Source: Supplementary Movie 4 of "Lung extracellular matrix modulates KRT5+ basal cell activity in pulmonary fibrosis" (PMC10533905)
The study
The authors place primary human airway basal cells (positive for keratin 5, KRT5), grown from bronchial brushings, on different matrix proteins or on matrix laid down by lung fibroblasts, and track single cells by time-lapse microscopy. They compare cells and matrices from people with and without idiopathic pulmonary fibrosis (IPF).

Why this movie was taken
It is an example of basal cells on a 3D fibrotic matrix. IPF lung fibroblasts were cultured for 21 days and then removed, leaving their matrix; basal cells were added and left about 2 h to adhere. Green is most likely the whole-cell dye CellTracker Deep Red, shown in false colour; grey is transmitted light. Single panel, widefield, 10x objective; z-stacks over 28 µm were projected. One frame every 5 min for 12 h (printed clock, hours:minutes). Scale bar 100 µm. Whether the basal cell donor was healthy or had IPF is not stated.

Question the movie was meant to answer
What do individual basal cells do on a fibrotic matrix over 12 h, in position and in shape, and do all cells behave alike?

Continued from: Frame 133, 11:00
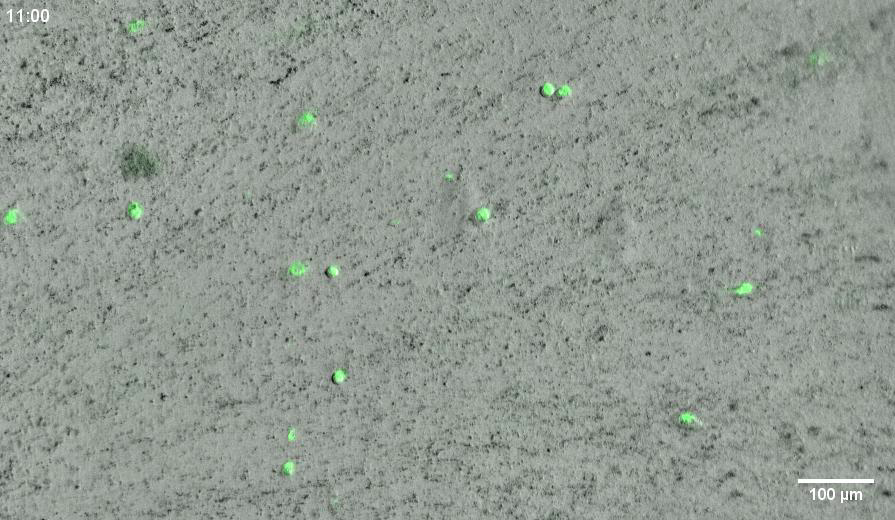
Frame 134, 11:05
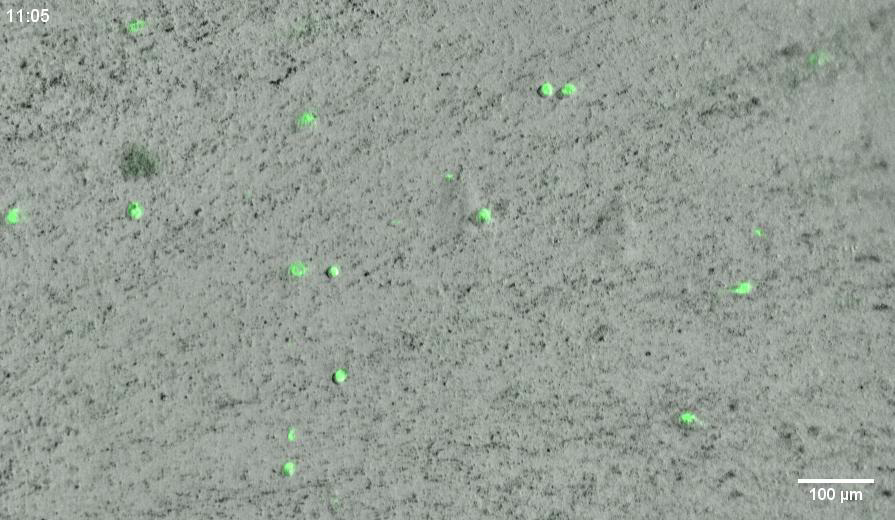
The basal cell that passed around its partner in the upper pair now breaks contact and moves on, so this encounter ends without lasting adhesion or a recoil toward the side it came from. The two centres go from about 22 to 29 µm apart and a clear gap opens. The passing cell does most of this, stepping about 5 µm outward and lengthening slightly, while its partner shifts only about 2 µm the opposite way. That small counter-step is near measurement error, but would fit release of tension as a weak contact gave way. The continued outward travel supports the idea that the migrant kept a working front through the contact, although one step cannot exclude mild repulsion.

The central migrant moves only about 2 µm, so its slowing continues into a near-stall, probably a weakened front. The right-hand spindle keeps its tapered tip and creeps a similar distance toward it, and most other cells remain fixed.

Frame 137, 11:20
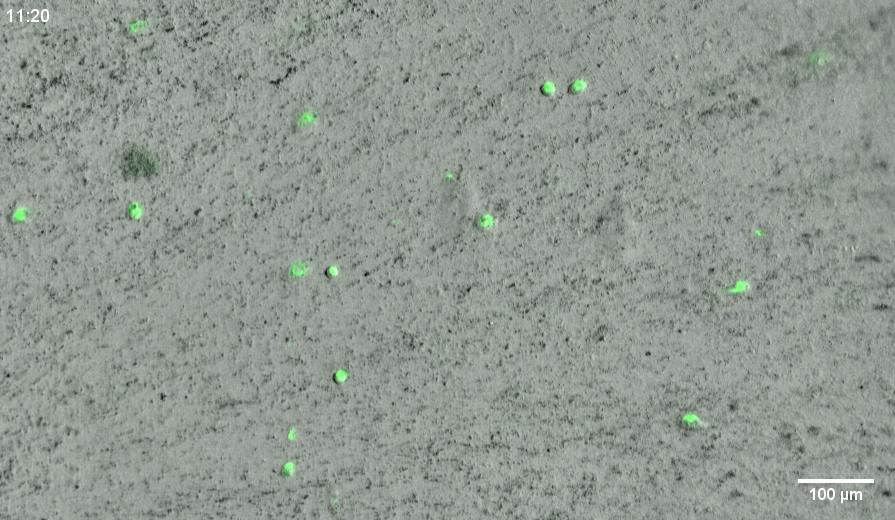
The cell leaving the upper pair moves by extending first and translocating afterwards. It stretches away from its partner by 11:10, and between 11:10 and 11:15 its centre creeps only a few micrometres. In the next five minutes the body jumps about 11 µm in that direction and rounds up, probably as actomyosin contraction pulls it forward after its rear adhesions release. The partner shifts about 4 µm the same way, so the gap still widens from about 28 to 39 µm. That following step weakens the earlier idea of recoil from a snapped contact, and supports a self-sustained front.

The central migrant's near-stall was brief: it moves about 8 µm, mostly before 11:15, almost directly across the streaks and at right angles to its earlier run. Its front was therefore probably redirected rather than lost. The left-edge cell, which had crept outward for most of the movie, has turned round and retraces about 9 µm, a true reversal of polarity. The right-hand spindle creeps about 5 µm toward its tapered tip, its body rounding behind it. The withdrawn larger cell of the parted central pair stays broad and patchy, and most others remain fixed.

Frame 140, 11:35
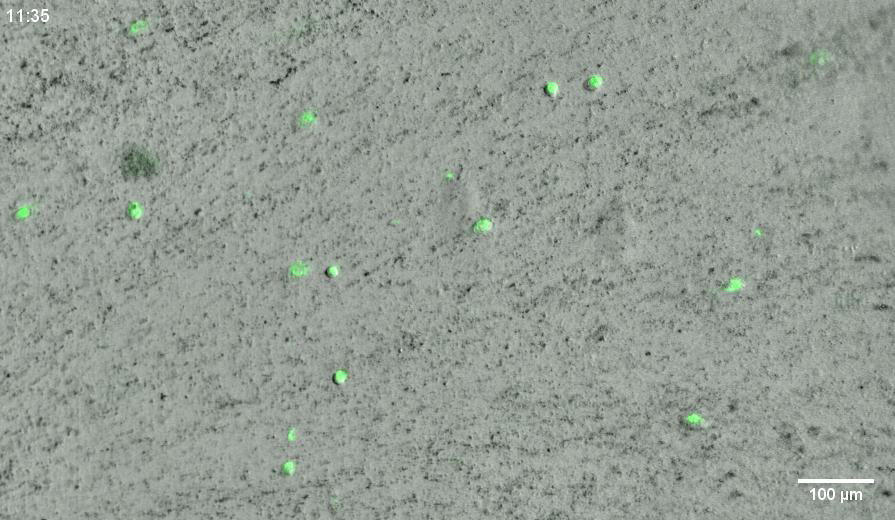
The basal cell that left the upper pair is now in a fast, directed run, so its front has outlasted the contact it came from. It crawls about 22 µm further in the same general direction, near 90 µm/h and among the fastest sustained travel here. It stays compact and moves in every five-minute step, so the earlier stretch-then-jump is not its only gait; adhesions probably now form and release almost continuously. Its partner follows by only about 3 µm, so the gap widens from 39 to 58 µm.

The central migrant keeps turning: having crossed the streaks, it now moves about 7 µm on a heading only some 20° off them but in the opposite sense to its long run. Its polarity axis has therefore swung round rather than been lost, and it is starting back the way it came.

The right-hand spindle advances about 6 µm toward its tapered tip, the body thickening up behind it, which supports that tip as a leading protrusion able to hold while contraction draws the cell in. The left-edge cell retraces a further 7 µm and becomes more compact, and the lower-right cell creeps about 5 µm. The broad, patchy cell and several round ones stay fixed.

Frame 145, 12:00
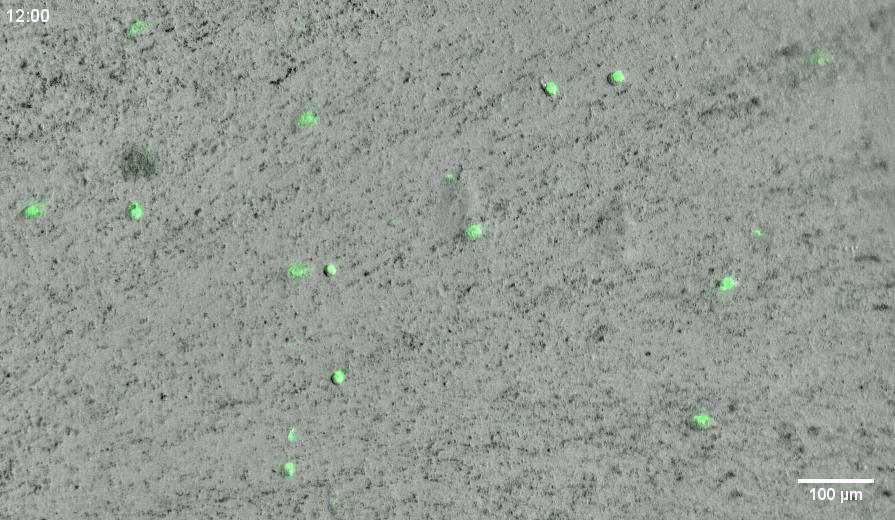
The basal cells end the 12 h in clearly different motile states, although they share one matrix. The cell that left the upper pair keeps its run going, adding about 30 µm in fairly even steps (some 73 µm/h) while compact; its partner stays put, so the gap reaches nearly 90 µm. Such persistence suggests a self-sustaining actin front with rapid adhesion turnover.

The central migrant completes its turn: it covers about 14 µm along the streaks but backward, almost opposite to its earlier run. Alignment may therefore bias the axis of its path without fixing the direction. The left-edge cell retraces another 12 µm, so within about an hour it has undone roughly 30 µm of outward travel. The right-hand cell moves about 10 µm toward its tapered tip, also back toward its starting area, and becomes rounder as the tip fades, as if contraction drew the body into it. The lower-right cell gains about 9 µm in its original direction.

The patchy cell stays spread and several round cells remain fixed. Differences in adhesion, polarity, cell state or local matrix could explain this variation; without a control matrix, it cannot be attributed to fibrosis.

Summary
Basal cells crawl by pushing actin forward at a front, gripping matrix through integrins and contracting to free the rear. None of these molecules is labelled here, so that mechanism comes from other work. On this IPF fibroblast matrix, 14 cells began compact and singly or doubly placed (00:00), and for about 50 minutes they mostly probed and pivoted. They then diverged. The lower-right cell migrated from before 02:20 to the end, ending about 195 µm from its start. Both initial pairs had separated by 03:25. One member of the central pair flattened by 04:40, contracted by 06:55, crawled quickly from about 07:40, and turned back after 11:00, ending nearly 180 µm from its start. Its former partner was met by another cell at about 07:05, and they parted by 09:25. In the upper pair, one cell returned, passed its partner (10:15–11:00) and ran off at 70–90 µm/h. Several cells hardly moved. Still 14 cells at 12:00, they showed no evident division or death.

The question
Individual cells do not behave alike. Two end nearly 180–195 µm from where they began, two others roughly 100 µm away, one about 60 µm, and four within 10 µm. Of those four, two never leave a 3 µm radius; they may be firmly anchored or not viable, which retained dye does not test. Some cells migrate persistently, others stop, restart or reverse. Shape also varies and is reversible: cells are round, spindle-shaped or patchy and spread. The matrix background does not drift, so the movement is the cells' own. The movie answers this descriptive question clearly for position but only partly for shape, because thin protrusions are unresolved and z is projected. It cannot show that fibrosis causes the behaviour: there is no control matrix in it, and donor status is unknown.

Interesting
First, spreading does not predict travel. The fastest half-hours (42–74 µm/h) belong to just two cells while fairly compact, and the central cell nearly stops while flattened. Yet the least motile cells are also round, and across all cells elongation goes weakly with higher, not lower, speed. Round may therefore cover two states, an anchored or inert cell and a runner. Thin lamellipodia could be too faint to see. Confidence is moderate for the pattern, low for mechanism. Live actin imaging with β1-integrin or ROCK inhibition would test it.

Second, a contact lasting over two hours dissolves, and one migrant passes its neighbour instead of turning back. Junctions may mature slowly on this matrix. Confidence is high for the breaks and fairly high for the passage, since in five-minute steps the dimmer, more textured cell can be followed around its brighter, round partner. E-cadherin imaging on IPF and control matrices would help.

Third, the left-edge and right-hand cells go out over 70 µm and double back on nearly the same line, and the central migrant begins to reverse at the end. In another movie of this study, a single cell on fibroblast matrix not described as fibrotic also goes out about 160 µm and returns to within about 35 µm of its start, so doubling back may not need fibrosis. Paths align only weakly with the visible streaks. In other epithelial cells, deposited footprints make cells turn back into ground already visited (PMC8257581), and migrating keratinocytes leave laminin-332 on their trails (PMC3341393). The reversals are clear; a footprint cause is a guess. Laminin-332 staining, LAMA3 knockdown and matrix preconditioned by earlier basal cells could separate footprints from fibre guidance.

